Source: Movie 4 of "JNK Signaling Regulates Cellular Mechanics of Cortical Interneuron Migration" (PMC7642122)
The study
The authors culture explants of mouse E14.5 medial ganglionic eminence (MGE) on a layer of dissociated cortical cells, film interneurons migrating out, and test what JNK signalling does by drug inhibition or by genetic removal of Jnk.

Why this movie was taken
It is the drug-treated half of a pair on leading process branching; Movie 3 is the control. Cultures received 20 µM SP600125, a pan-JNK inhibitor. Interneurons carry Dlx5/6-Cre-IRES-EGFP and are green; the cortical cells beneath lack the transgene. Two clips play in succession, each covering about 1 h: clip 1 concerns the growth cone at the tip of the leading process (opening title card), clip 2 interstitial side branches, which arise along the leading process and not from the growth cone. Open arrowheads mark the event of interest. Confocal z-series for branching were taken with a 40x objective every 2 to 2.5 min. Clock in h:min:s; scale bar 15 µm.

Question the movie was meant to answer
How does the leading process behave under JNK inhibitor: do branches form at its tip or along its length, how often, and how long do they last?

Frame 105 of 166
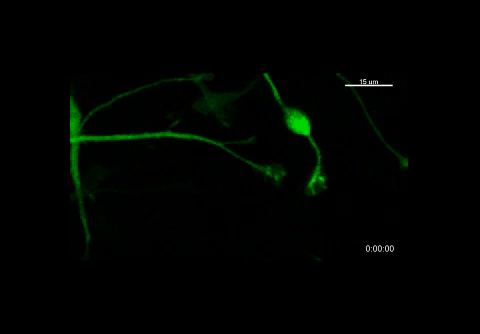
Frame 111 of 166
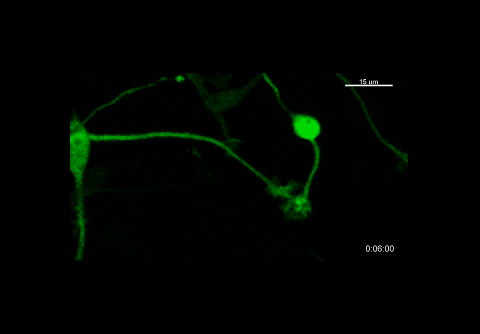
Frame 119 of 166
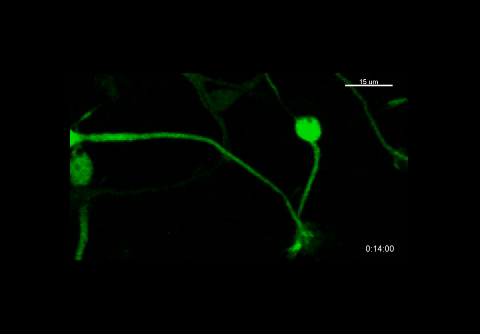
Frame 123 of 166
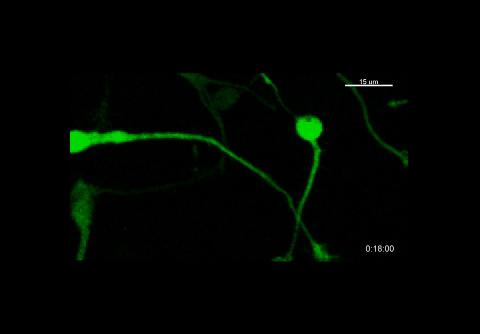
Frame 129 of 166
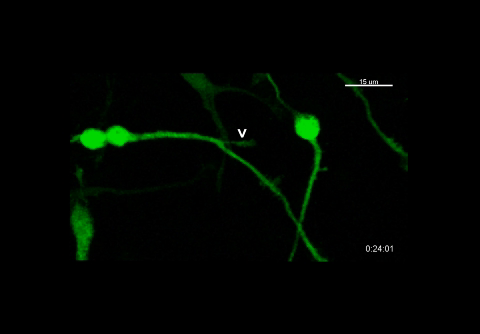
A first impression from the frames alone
One shaft site is reused: old offshoot, marked side branch, then the pre-jump swelling. Seen: the 11 µm offshoot at 0 min, the marked branch at 22-34 min and the small swelling at 50 min all lie at nearly the same place in the field, where dim processes from other cells also meet the shaft. The old offshoot and the new branch both leave the outer side of the bend and continue the line of the proximal shaft. Inference: a substrate adhesion, a neurite contact or a persistent microtubule discontinuity could mark a site that first allows branching and later collects the swelling. If so, interstitial branching would not be random along the shaft, and branch site and nuclear stepping site would be linked. Chance and projection overlap remain possible in one cell.

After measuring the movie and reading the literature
One bend regrows a branch; swelling coincidence ordinary
In one drug-treated migrating neuron a side branch disappeared and, 12 to 16 minutes later, another grew out within about 2.5 micrometres of the same bend in the leading process, but the swelling that followed lies where swellings normally lie ahead of the cell body, so no lasting 'marked site' is shown.

What cannot be tested comes first. The proposed cause (adhesion, contact or microtubules) has no label here, and one pair of branches in one cell cannot show reuse beyond chance.

A migrating interneuron extends a leading process, grows and withdraws side branches, and then moves its cell body forward into a swelling. The first reader proposed that one spot served an old offshoot, the marked branch and the swelling.

The two branches hold up, as 1 pair in 1 cell. An offshoot leaves the outer side of the bend at 0-4 min, with a remnant at 6 min. By 16-20 min nothing remains beside the crossing, and at 22 min a bright wedge appears and grows into the branch the authors mark. The bases agree within 1.6-2.5 µm on a visible shaft of about 60 µm, though two methods disagree on which lies further out. At first the new branch is far brighter than the dim process crossing there.

The swelling does not support a shared mark. Its peak advances from x = 204 px at 42-44 min to 222 px at 48-50 min, and the soma follows at 52 min. At 50 min its distal edge is 11.0 µm ahead of the soma, the paper's usual distance under this drug. The same cell's previous swelling parked about 30 µm back with no branch seen. A swelling peaked at a side-branch base in 2 of 4 side-branch clips, this one and Movie 7; Movie 3 did not, and Movie 6 could not be measured. Movie 7, and the peak holding at the bend here for two time points, count against my reading.

For the branch pair, chance is not excluded: two random sites fall within 3 µm in about 10% of draws, and among five protrusions some pair lies within 2 µm in about half. The place is also a bend and a neurite crossing, but the neurite arrives after the first offshoot. Regrowth after retraction was testable in one other clip, Movie 3, and did not occur, within a window shorter than the gap seen here; earlier, that cell's protrusions did cluster within about 2-4 µm of the later branch.

The paper leaves the old offshoot out of Fig. 2F and reports branch rate and lifetime, not position. MGE growth cones split and lose one branch, fitting the old offshoot, but any split happened before filming. In retinal axons branch sites are pre-marked by docked RNA, yet re-emergence at one site was rare. What is left as new is a single instance in a leading process. Deciding test: map branch bases in many cells over the full recordings against randomised positions.

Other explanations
A. Local branch-competent zone that persists (adhesion, microtubule end, old stump), about 0.2. For: same base and direction after a clean gap; Movie 3 protrusions cluster within about 2-4 µm before its branch forms. Against: one pair in one cell, no marker, 0 of 1 regrowth in Movie 3 (short window), where the later protrusions arose about 3-10 µm further along. B. Neurite contact triggers the branch, about 0.15. For: the dim cell's growth cone reaches this spot at about 2-6 min and its process stays; in Movie 7 a neighbouring cell passes close to the later base (by eye). Against: the old offshoot was there at 0 min with the dim tip still about 5 µm away; the Movie 3 branch had no visible green neurite at its base; projection does not prove contact and the feeder cells are unlabelled. C. Marked branch belongs to the dim cell, or overlap, under 0.05. Against: peak near base 147 at 22 min versus 26-39 for the dim process. Caution: at 24-32 min the branch's median is only 37-50. D. Drift or encoding artefact, under 0.05: the bend and lower dim process hold position; repeats are duplicated time points. E. One mark that serves branches and also collects the swelling (the reader's full claim), about 0.05: swelling at a base in 2 of 4 side-branch clips.

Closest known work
Nearest: PMC5563073 (opened): Xenopus retinal axons in vivo; RNA granules dock at 84% of filopodial sites before emergence versus 16% of random sites, so branch sites are pre-marked. It says emergence, retraction and re-emergence at the same site was 'rarely observed', partial retraction and re-extension common. Same: locally specified branch sites; differs: axon, no nucleokinesis. Left as new: one instance of re-emergence after full retraction, in an interneuron leading process. PMC11412908 (opened): MGE growth cones divide into paired branches, one of which collapses and is eliminated; supports the losing-branch origin; no site reuse in the passages read. PMC4396449 (opened): review; one branch stabilises, then a swelling forms near the soma and the nucleus follows; no shared site. PMC4522564 (opened): on pure N-cadherin, MGE cells rarely swell; adhesion matters, no site mapping in the passages read. PMC3549987 (not opened; abstract only): collateral branching confined to a region of motor axons.

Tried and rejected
Branch-base localisation better than 2.5 µm: extrapolation and detachment order the bases oppositely. The line fit at 0 min was discarded because it caught only the branch tip. Swelling peaks in Movie 6 were unreliable: neighbours and an oblique path confuse the tracer. Curvature after 36 min was discarded because the tracer follows the soma. Clip 1 of Movie 4: a shaft offshoot persists and a second swelling sits short of the growth-cone-split branch, not at it (by eye). Movie 5 was sampled coarsely and offers no side-branch regrowth test. Ten literature searches found no report of branch-site reuse in interneuron leading processes; older axon-branching papers may be missed. Needed but not possible here: original z-series, many cells, labels for adhesions, microtubules and feeder-cell membranes, randomised-position test.

